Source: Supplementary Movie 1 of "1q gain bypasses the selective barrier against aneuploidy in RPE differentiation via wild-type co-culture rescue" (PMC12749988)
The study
The authors study the chromosome content of individual cells in human embryonic stem cell (hESC) cultures, and ask how it affects the cells' differentiation into retinal pigment epithelium.

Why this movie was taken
To watch mitosis directly in living, undifferentiated hESC. The cells were seeded as a monolayer on glass-bottom plates in stem cell medium. Two live dyes were added and left in during imaging: NucBlue for DNA and SiR-tubulin for microtubules. In the frames DNA appears to be blue and microtubules red; the colour key is not printed. Which hESC line was filmed is not stated. Laser-scanning confocal microscope, 37 °C, 5% CO2. The methods give one image every 10–15 min for 15–18 h; the movie description says it is a fragment of 24 h of imaging. No clock or scale bar is visible in the first and last frames. The file has 1376 frames but only about 449 distinct ones, so images are repeated.

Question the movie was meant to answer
How do these cells divide, and what do their spindles and chromosomes look like during mitosis?

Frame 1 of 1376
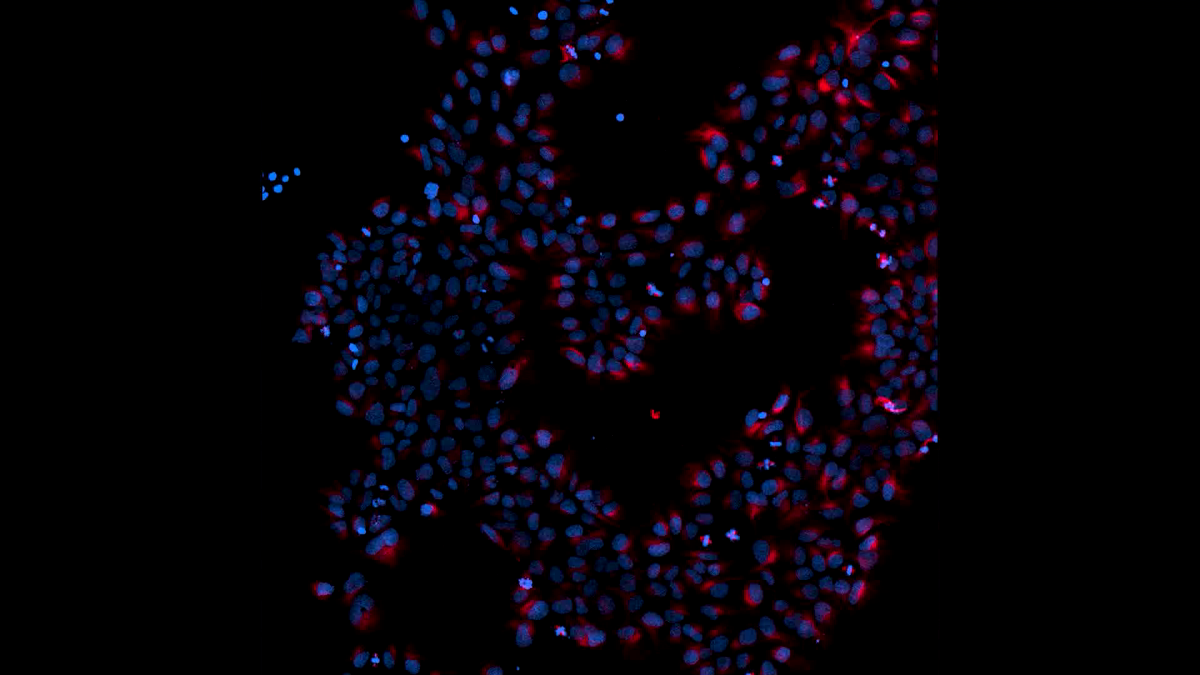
Human embryonic stem cells are growing here as an undifferentiated monolayer of connected sheets with bare gaps between them. Pluripotent cells are known to cycle quickly with a short G1, so many divisions should fall within the recording. In a normal mitosis, chromosomes condense, microtubules from two poles capture sister kinetochores, and the chromosomes align on one plate. The spindle checkpoint delays anaphase until they are attached. Extra poles or faulty attachments can missegregate chromosomes and produce aneuploid daughters, the risk this movie can examine directly.

Most cells are in interphase, with smooth oval nuclei dimly stained by NucBlue and SiR-tubulin concentrated to one side of the nucleus, probably around the centrosome. Scattered cells are in mitosis, their chromosomes compact and bright. Some have a straight metaphase plate with one tubulin focus on each side, as expected of a bipolar spindle. In the lower-right sheet, one cell instead has lobed chromosomes wrapped around three tubulin foci, which suggests a tripolar spindle, though a still cannot show whether it will last. Small, round, uniformly bright bodies are probably pyknotic nuclei of dying cells. SiR-tubulin is taxane-based, and paclitaxel itself can induce multipolar spindles (PMC11203710), so the dye could contribute.

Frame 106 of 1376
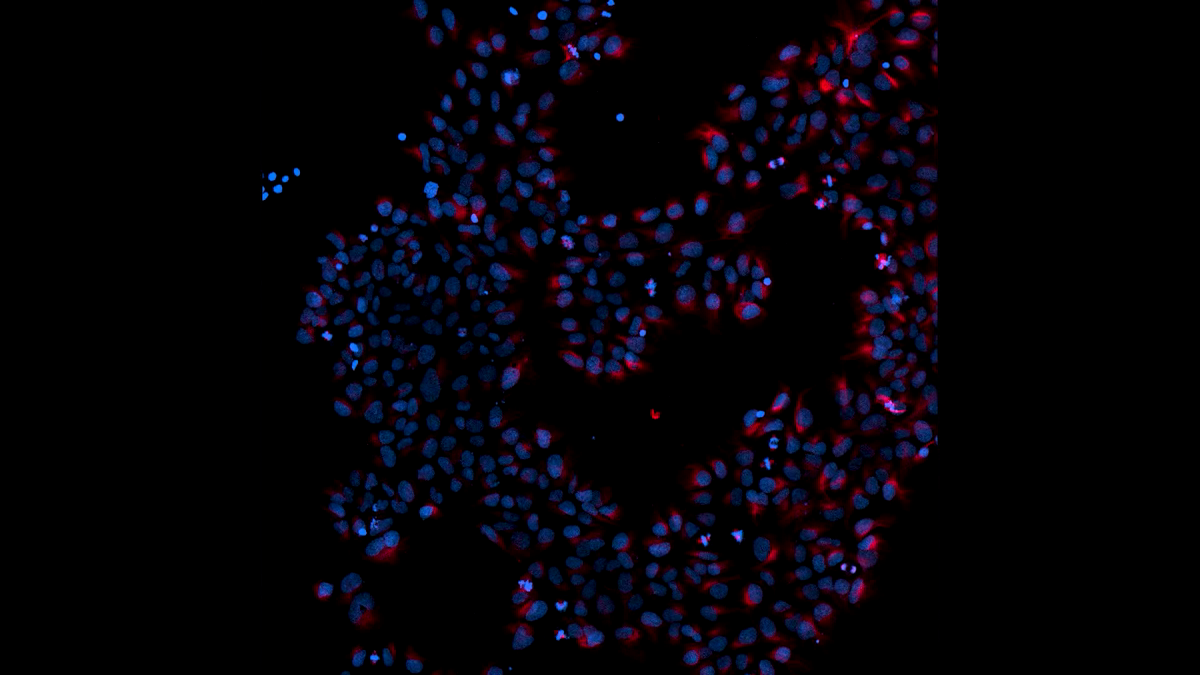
Several cells have passed the spindle checkpoint and separated their chromosomes in two, while neighbours still wait before anaphase. A cell in the lower-right sheet splits first, and its paired chromatin masses then round up. Later a cell facing the central gap and another in the upper-right sheet each separate one plate into two compact masses within well under an hour if timing is even. This is what separase cutting cohesin would produce, with a bipolar spindle pulling the sisters apart, and no lagging chromatin is evident at this resolution.

Two neighbours in the lower-right sheet do not divide. One keeps lobed chromosomes, with three tubulin foci in its first images; the other begins with a plate and gains a third arm of chromosomes beside extra tubulin. Extra spindle poles are the simplest reading, and they would leave kinetochores poorly attached and the checkpoint on. In the central sheet, a bent plate with a pole on each side swings to a new angle without splitting, so its spindle is rotating. In the upper-right sheet a bipolar plate keeps small chromosome masses beside its poles, as if some have not congressed. New cells condense their chromosomes meanwhile, so mitotic entry continues. If the file spans 15–24 h evenly, roughly 1–2 h have passed.

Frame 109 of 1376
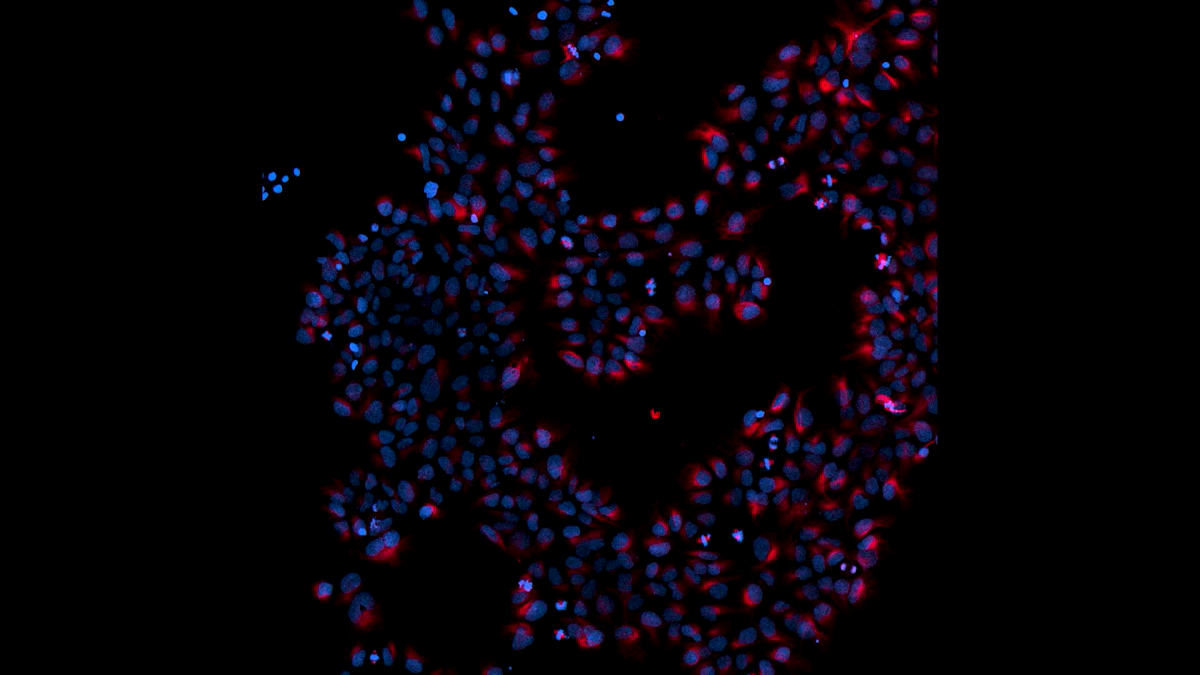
The mitotic cells barely advance over this short step, probably about one new image. That fits a system in which chromosome separation is quick but the checkpoint-controlled wait before it can be long. In the upper-right sheet, the cell that had already split its chromosomes now shows two more distinct, compact masses, consistent with late anaphase moving toward telophase. The pairs in the lower-right sheet stay apart, so their sisters have not rejoined.

The irregular, lobed and cross-shaped chromosome figures elsewhere remain undivided. One crown-shaped mass beside the lower gap looks slightly more compact, with tubulin in its notch. This could be a spindle pole gathering chromosomes or just a different optical slice, so it does not establish multipolarity. SiR-tubulin brightens around many interphase nuclei at once, more likely a small focus change than coordinated microtubule assembly.

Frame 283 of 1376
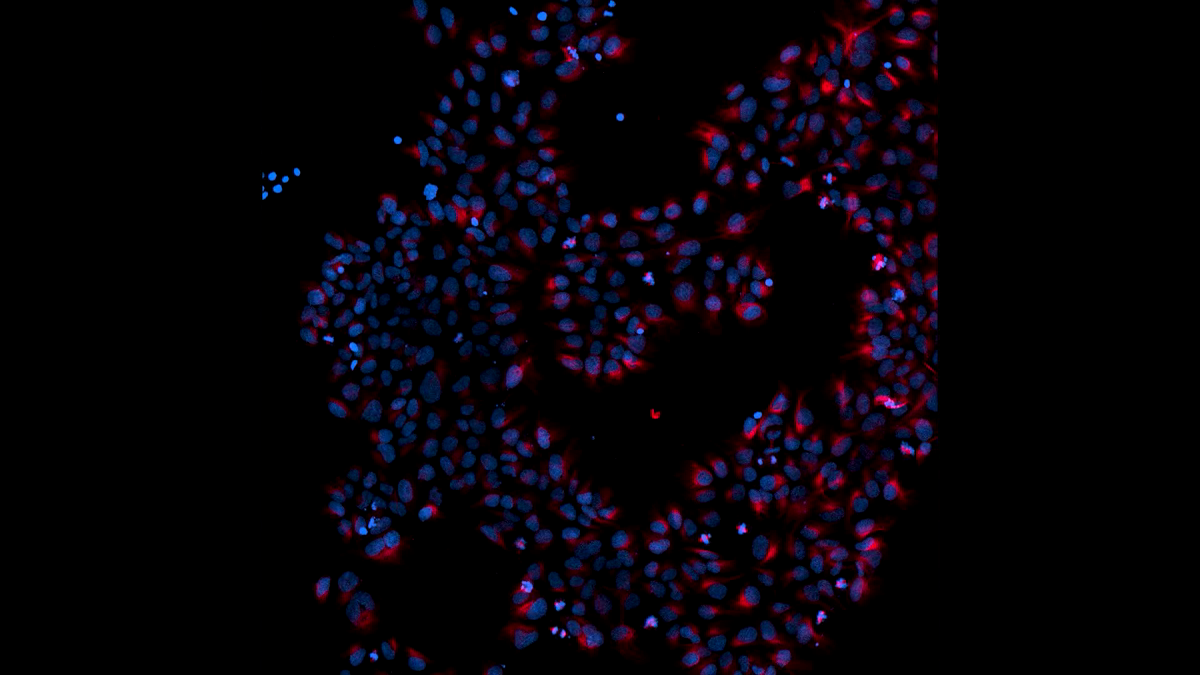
Division now runs from chromosome separation into nuclear rebuilding. Beside the central gap, the pair that had already split moves farther apart, with thin tubulin between the sisters. This fits the spindle midzone narrowing toward a midbody as cytokinesis nears its end, and their dimmer, broader chromatin suggests decondensation. Just below, a neighbouring plate holds through much of the interval, then parts quickly into two masses. A third cell, beside the lower gap, first gathers a trailing arm of chromosomes from near one pole into a straight plate, then divides between two poles, as late congression satisfying the checkpoint would predict. The earlier pair in the lower-right sheet has largely returned to interphase brightness, while the upper-right daughters are still decondensing.

Entry continues: nuclei at the right edge and at the outer margin of the lower-right sheet turn grainy, then compact around fresh tubulin foci. Several cells stay undivided while neighbours finish. Of the two neighbouring delayed cells in the lower-right sheet, one now shows two main tubulin foci where it began with three, so its poles may be merging; the other keeps its third arm. Beside the lower gap, a cell that entered mitosis near the start of the film is becoming three-pronged. That points to extra poles as a cause of delay, though dye effects remain possible.

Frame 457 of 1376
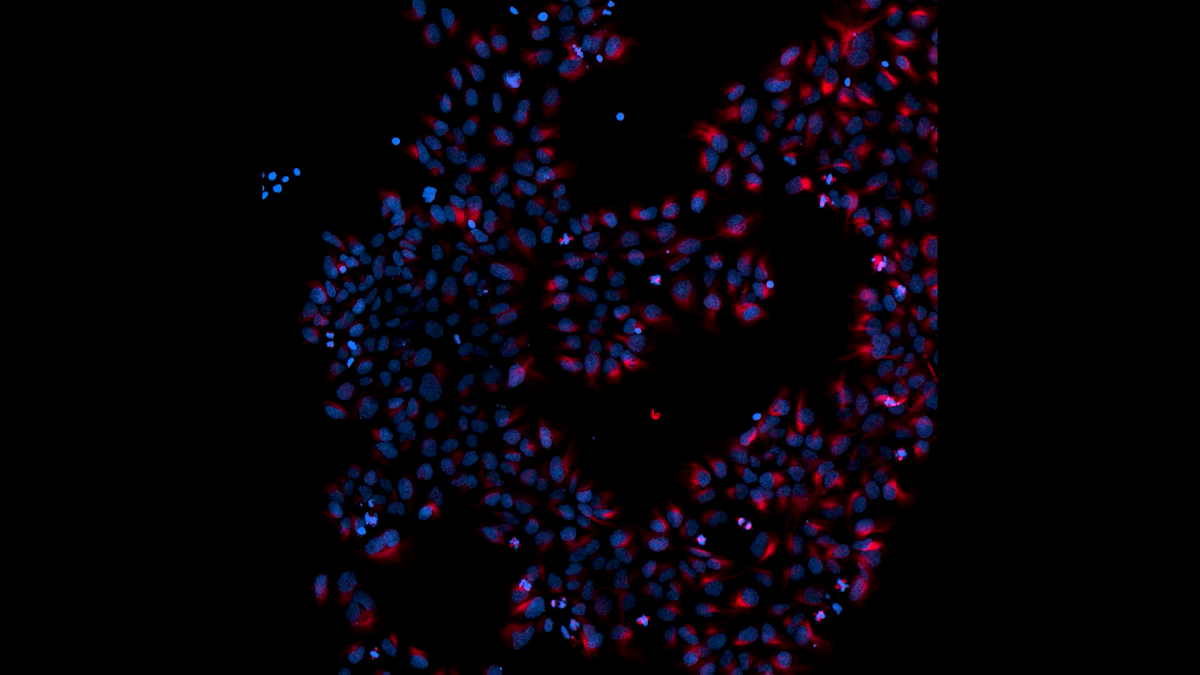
A tripolar spindle drives anaphase beside the lower gap. A cell that had condensed near the start of the film holds a three-pronged chromosome figure, then splits it into one compact mass and a larger V-shaped mass, with tubulin at the single mass and at both tips of the V. Three poles pulling on one chromosome set would produce this, and the V carries nearly twice the NucBlue signal of its sister, whereas two-pole divisions nearby split almost equally. Unequal chromosome sets are therefore likely, although the signal is partly saturated.

One of the two neighbouring delayed cells in the lower-right sheet takes the other route. Its three early tubulin foci have become two, its chromosomes align on a plate, and it then divides in two. In cancer cells, such pole merging lets division proceed but leaves kinetochores attached to the wrong poles (PMC2719800), so a two-way split does not guarantee equal daughters. It had been in mitosis since the first frame, roughly 5–8 h if timing is even. Its partner contracts into a rosette without dividing. At the outer margin, another cell now shows a Y of chromosomes between three tubulin foci.

At the left margin, a cell also condensed since the first frame aligns its plate and divides in two, and the daughters beside the central gap decondense.

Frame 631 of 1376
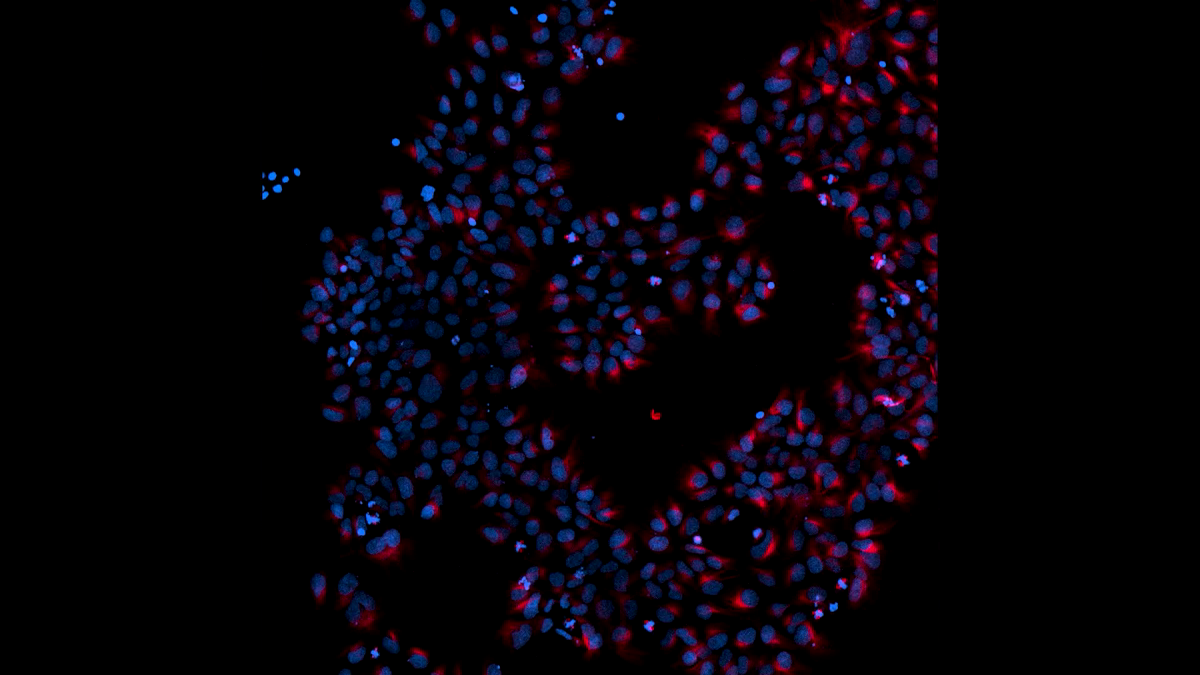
Cells with extra poles are resolving in different ways. In the lower-right sheet, the sisters from the cell whose poles merged move apart with a thin tubulin strand between them, probably the midzone compacting into a midbody, and their chromatin broadens and dims. Near the outer margin, the Y-shaped figure loses its third tubulin focus and its chromosomes collapse onto one straight plate between two poles, so pole merging is seen again; it does not yet divide. Beside the lower gap, the two arms of the tripolar anaphase draw together, so three poles yield only two decondensing daughters, one larger. That suggests cytokinesis cut between the single set and the pair, though membranes are not labelled.

The delayed partner in the lower-right sheet never separates its chromosomes here; its rosette shrinks into a smooth, round, bright body, as in death during mitosis or a collapsed spindle. A right-edge cell and another at the outer margin build three-pole figures and wait. Higher on the right edge, an already bright body is joined by two neighbouring smooth nuclei that shrink into dense clumps, so those clumps are dying neighbours rather than sisters. In the central sheet a nucleus condenses, and in the left sheet a long-held plate begins to part.

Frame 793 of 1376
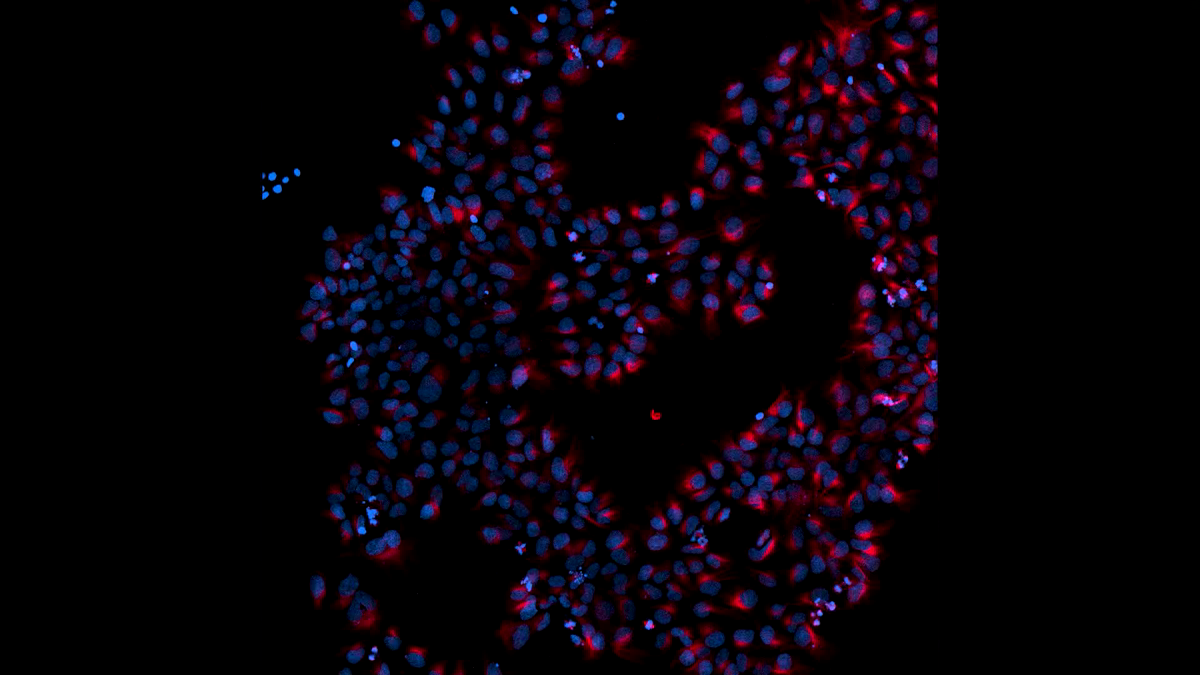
Tripolar spindles now separate chromosomes three ways. At the outer margin of the lower-right sheet, a cell that has carried three tubulin foci for hours splits its chromosomes into three compact masses, each beside its own focus. A right-edge cell with three foci begins the same kind of anaphase at the end of the interval. Each daughter of such a division would inherit a different, probably unbalanced, share of the genome. Just above the first cell, the one whose third pole had merged divides cleanly in two. In the small group below the lower gap, a bipolar plate that had kept chromosomes beside a pole since the first frame also divides in two.

In the left sheet, by contrast, the two masses that began to part never move away; they rejoin into one ring-shaped nucleus with a central hole, so one cell has probably failed cytokinesis and doubled its genome.

The delayed partner in the lower-right sheet pulls into two bodies early on, which become ring- and crescent-shaped and only start to fragment at the end. This fits either a failed mitotic exit or ring-like apoptotic chromatin. A nucleus in the central sheet shrinks into a lumpy mass without tubulin foci, so it is more likely dying than dividing.

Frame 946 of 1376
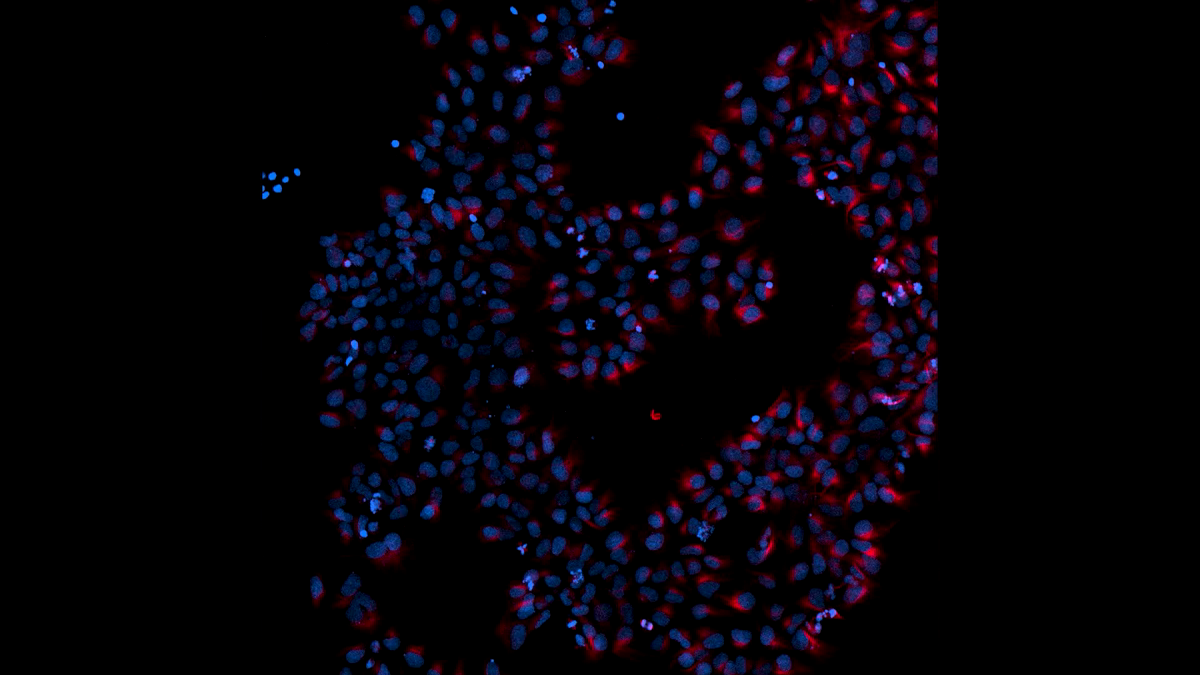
Very long mitoses are still ending in division. Near the top of the central sheet, a cell condensed since shortly after the film began, about 9–14 h if timing is even, swells its plate and parts it into two masses with a tubulin focus at each end. The masses stay whole and begin to lengthen rather than bead, so this is anaphase rather than apoptotic fragmentation. At the right edge, the tripolar anaphase completes: three masses separate, then the two on one side come together, leaving two decondensing daughters joined by a tubulin strand. Their total NucBlue signals end up similar, so equal amount need not mean the correct chromosomes.

The three-way division at the outer margin fares differently. One of its masses dims as if decondensing, while the other two remain dense and become strung with neighbouring compact bodies. In the lower-right sheet, the delayed partner finishes breaking into chromatin beads, which supports death after failed mitosis.

Entry continues: in the left sheet a nucleus turns grainy, then condenses into a lobed figure and waits. The compact crown-shaped mass in the central sheet still lacks spindle foci, so it is probably a dying nucleus. SiR-tubulin changes across the whole field together, as in earlier images, so it does not report coordinated microtubule loss.

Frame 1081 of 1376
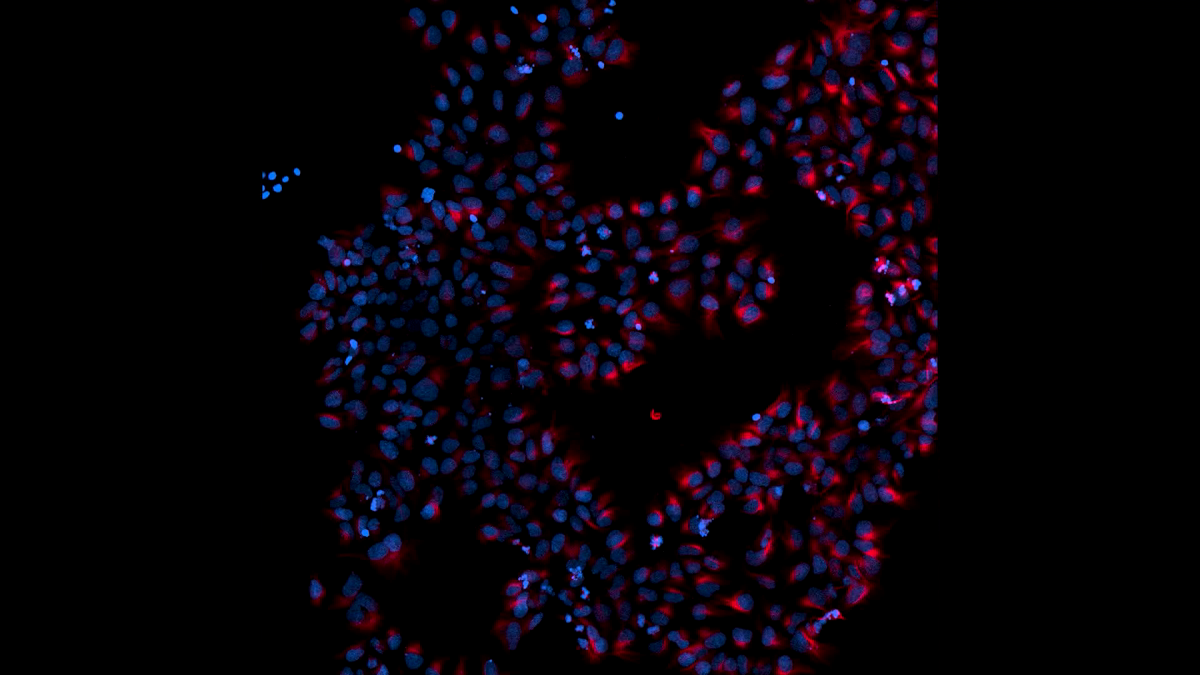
Mitotic exit continues alongside entry. In the upper-right sheet, a cell that has held a bipolar plate since the first frame, with chromosomes stranded beside its poles for much of that time, finally parts into two masses that decondense. Its wait was roughly 10–16 h if timing is even, which is what a checkpoint held on by a few uncongressed chromosomes would do. Beside the lower gap, a cell in mitosis for about 6–10 h settles its lobed chromosomes onto a plate and also divides in two. These are successful exits in form, but chromosome balance cannot be read.

At the lower tip of the central gap, a nucleus turns grainy and condenses around two tubulin foci within about an hour, probably prophase passing into prometaphase as CDK1–cyclin B drives condensation and spindle assembly. A nucleus at the top of the central sheet also condenses. The lobed cell in the left sheet has now waited roughly another 1.5–2.5 h, so it counts as delayed.

One death here starts from interphase: beside the lower gap, a smooth nucleus shrinks, becomes lumpy and begins to break up without forming a spindle. The compact figure in the central sheet likewise shows no spindle, so dying nuclei and waiting mitoses must be told apart by their tubulin.

